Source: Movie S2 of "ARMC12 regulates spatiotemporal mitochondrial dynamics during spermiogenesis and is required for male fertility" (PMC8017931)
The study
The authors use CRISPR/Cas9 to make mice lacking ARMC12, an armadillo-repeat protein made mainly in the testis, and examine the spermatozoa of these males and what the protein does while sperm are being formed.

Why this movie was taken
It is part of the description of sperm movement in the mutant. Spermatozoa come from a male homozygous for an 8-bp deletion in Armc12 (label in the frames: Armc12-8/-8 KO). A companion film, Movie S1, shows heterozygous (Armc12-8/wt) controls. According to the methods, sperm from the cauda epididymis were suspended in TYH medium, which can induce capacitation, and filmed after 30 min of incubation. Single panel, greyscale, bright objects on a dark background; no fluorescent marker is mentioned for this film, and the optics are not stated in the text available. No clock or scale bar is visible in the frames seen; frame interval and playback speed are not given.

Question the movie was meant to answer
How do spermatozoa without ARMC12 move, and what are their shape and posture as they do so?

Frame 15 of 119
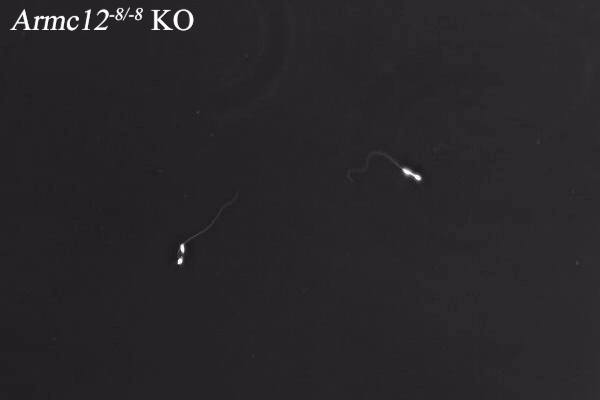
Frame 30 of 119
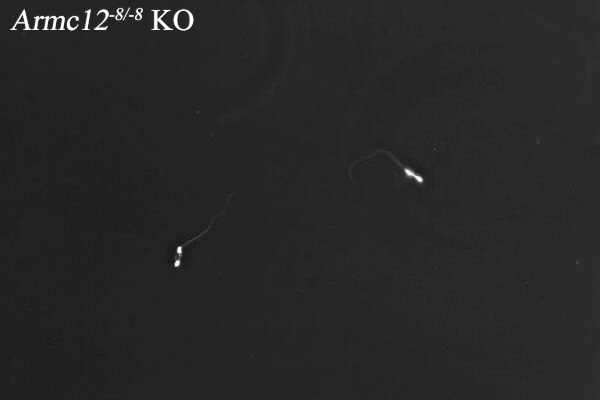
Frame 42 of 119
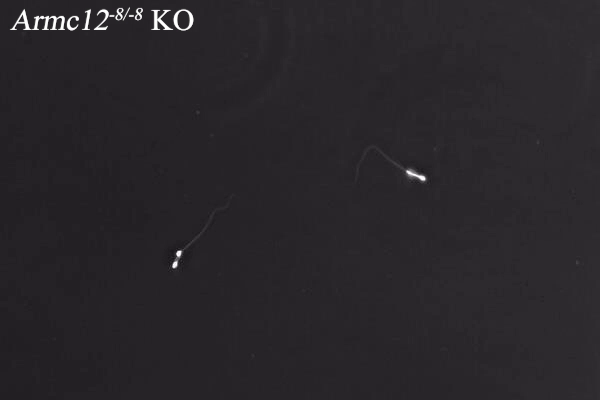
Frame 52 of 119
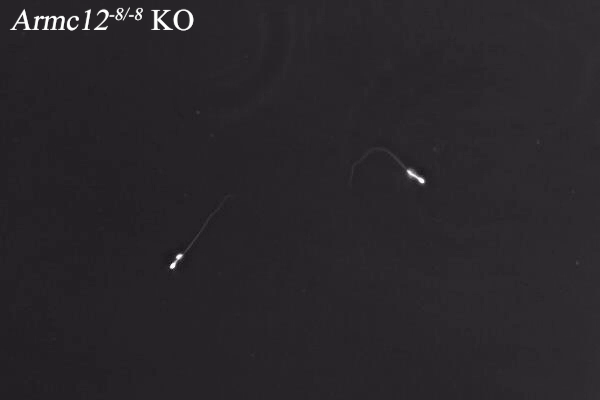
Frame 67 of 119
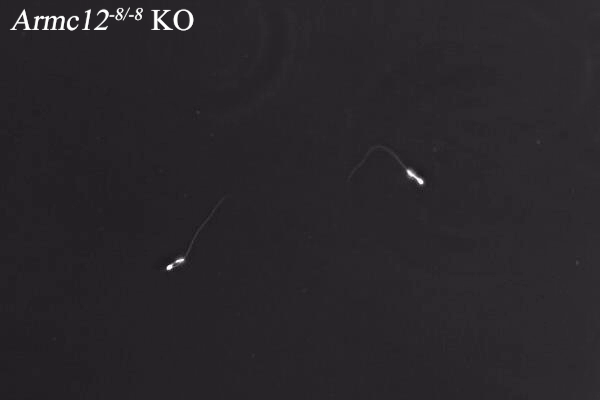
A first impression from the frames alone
The paired strands behave as a flat loop that closes edge-on, which suits a folded midpiece better than a round droplet. In the frames, the dark gap is open at both side-on views (about 21-34 and 71-105) and closes to one strand at both in-line views (about 48-58 and 112-119). The outer strand keeps to the side away from the tail. A roughly round cytoplasmic droplet should keep its width from every angle, whereas a flat loop should not. Inference: two arms of a folded midpiece, in which case the leading lobe may be the fold and the head may lie at the rear lobe. A flattened cytoplasmic flap is not excluded.

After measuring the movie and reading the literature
Folded sperm midpiece seen while rolling
In one mutant mouse sperm, two strands at the front part, close and part again on the mirror side as the cell turns, most simply because its midpiece is folded back on itself, a posture the paper already shows in stained sperm.

The filmed cell carries no stain, so which lobe holds its head was not tested, and the loop is clear in only 1 of 5 mutant sperm filmed (1 of 2 in S2, 0 of 3 fully visible in S4).

Sperm lacking ARMC12 build a loose mitochondrial sheath. The first reader proposed that one of them swims with its midpiece folded into a flat loop, its leading lobe being the fold and not the head.

The paired strands are real in that cell. A dark gap divides them in 63 of 119 frames, in two periods, and one brighter strand replaces them between and after. The fainter strand changes side from the first open period to the second, as the tail swings from about +40 to -40 degrees. A rigid flat object turning on its long axis would do this; a round droplet would not. One part of the claim fails: at frames 109-119 the gap is shut while the tail is still 21-31 degrees off axis. The film covers less than one turn.

A fold is the best reading, at about 75%. In Figs. 1D and S5E all four stained mutant sperm have the nucleus beside the tail and the mitochondria at the far end. One cell in S5E, from the second mutant line, shows the flagellum returning past the head with a slit between it and the midpiece, which is the filmed geometry at rest. The text says, citing this movie, that sperm cannot keep the head at the apex.

Other panels warn against generalising. In Fig. S3D one of four isolated marked sperm has its head in front, and Fig. S2C has at least two that look the same, with a clump where the tail begins. Fig. 2C shows an unbent cell. The short distance between lobes does not decide the matter, because head-leading cells can be as compact and one of five control sperm never extended past 15.8 pixels. A leading head with a flap of membrane therefore remains possible.

The nearest other result is the Odf4 mutant, with hairpin flagella, a large droplet, a still midpiece and backward swimming. Tmem225 mutants also form hairpins. Folded sperm are thus known here and elsewhere. What remains is that the arms of one live cell part, close and reverse as it turns. That is a view of a known fold, not a new behaviour. What causes the fold was not tested by this film.

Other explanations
1. Head in the leading lobe, sharp bend at a mitochondrial clump or droplet in the rear lobe; the second strand is a membrane flap or cytoplasm: about 17%. For: at least two cells in S2C and one in S3D have this posture, and a flat flap also reverses on rolling. Against: stained cells of Figs. 1D and S5E (4 of 4), the text on S2, and no flap shown in these figures.
2. Peeled mitochondrial strand beside a single flagellum: about 5%. For: loose mitochondria in Figs. 1D, 2C. Against: the strand runs lobe to lobe in both open runs.
3. Active opening and closing rather than rolling: about 2%. Against: strand changes side with a smooth tail swing.
4. Ringing, halo, repeated frames: about 1%. Against: runs of 28 and 37 frames, absent from the neighbour.
A round empty droplet is disfavoured because the gap closes. Cytoplasm held inside a fold is not excluded and fits the main reading.

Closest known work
PMC8017931 (source, opened): fold and head off the apex; S5E shows the two arms in a still. No rolling loop described.
PMC9941515 (Odf4 knockout, passages opened): nearest other paper. Over 90% hairpin flagella with a large droplet in the midpiece, immotile midpiece, beating principal piece, backward progression. Different gene; no rolling loop in passages read; its videos not seen.
PMC10875271 (Tmem225, passages opened): 180 deg hairpins in cauda.
PMC6066314 (Lrrc8a, passages opened): disorganised sheath with angulated or coiled tails.
PMC7549768 (Tbc1d21, opened): word search gave no hairpin passage.
PMC6473107 (Gk2): search listing only.
Left as new: only that one live folded cell shows its arms closing and reversing as it turns.

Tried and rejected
First crops missed the cells. The simple rule 'in line equals closed' was rejected. Threshold width was noisy and dropped. Lobe spacing as proof of a fold was rejected on recheck. Fig. S2C as support was withdrawn: some cells there are head-leading. Tail-contour length as a magnification check returned no output and remains undone. The S4 middle cell, enlarged at 67-113, shows no clear second strand. Searches found no report of this loop.

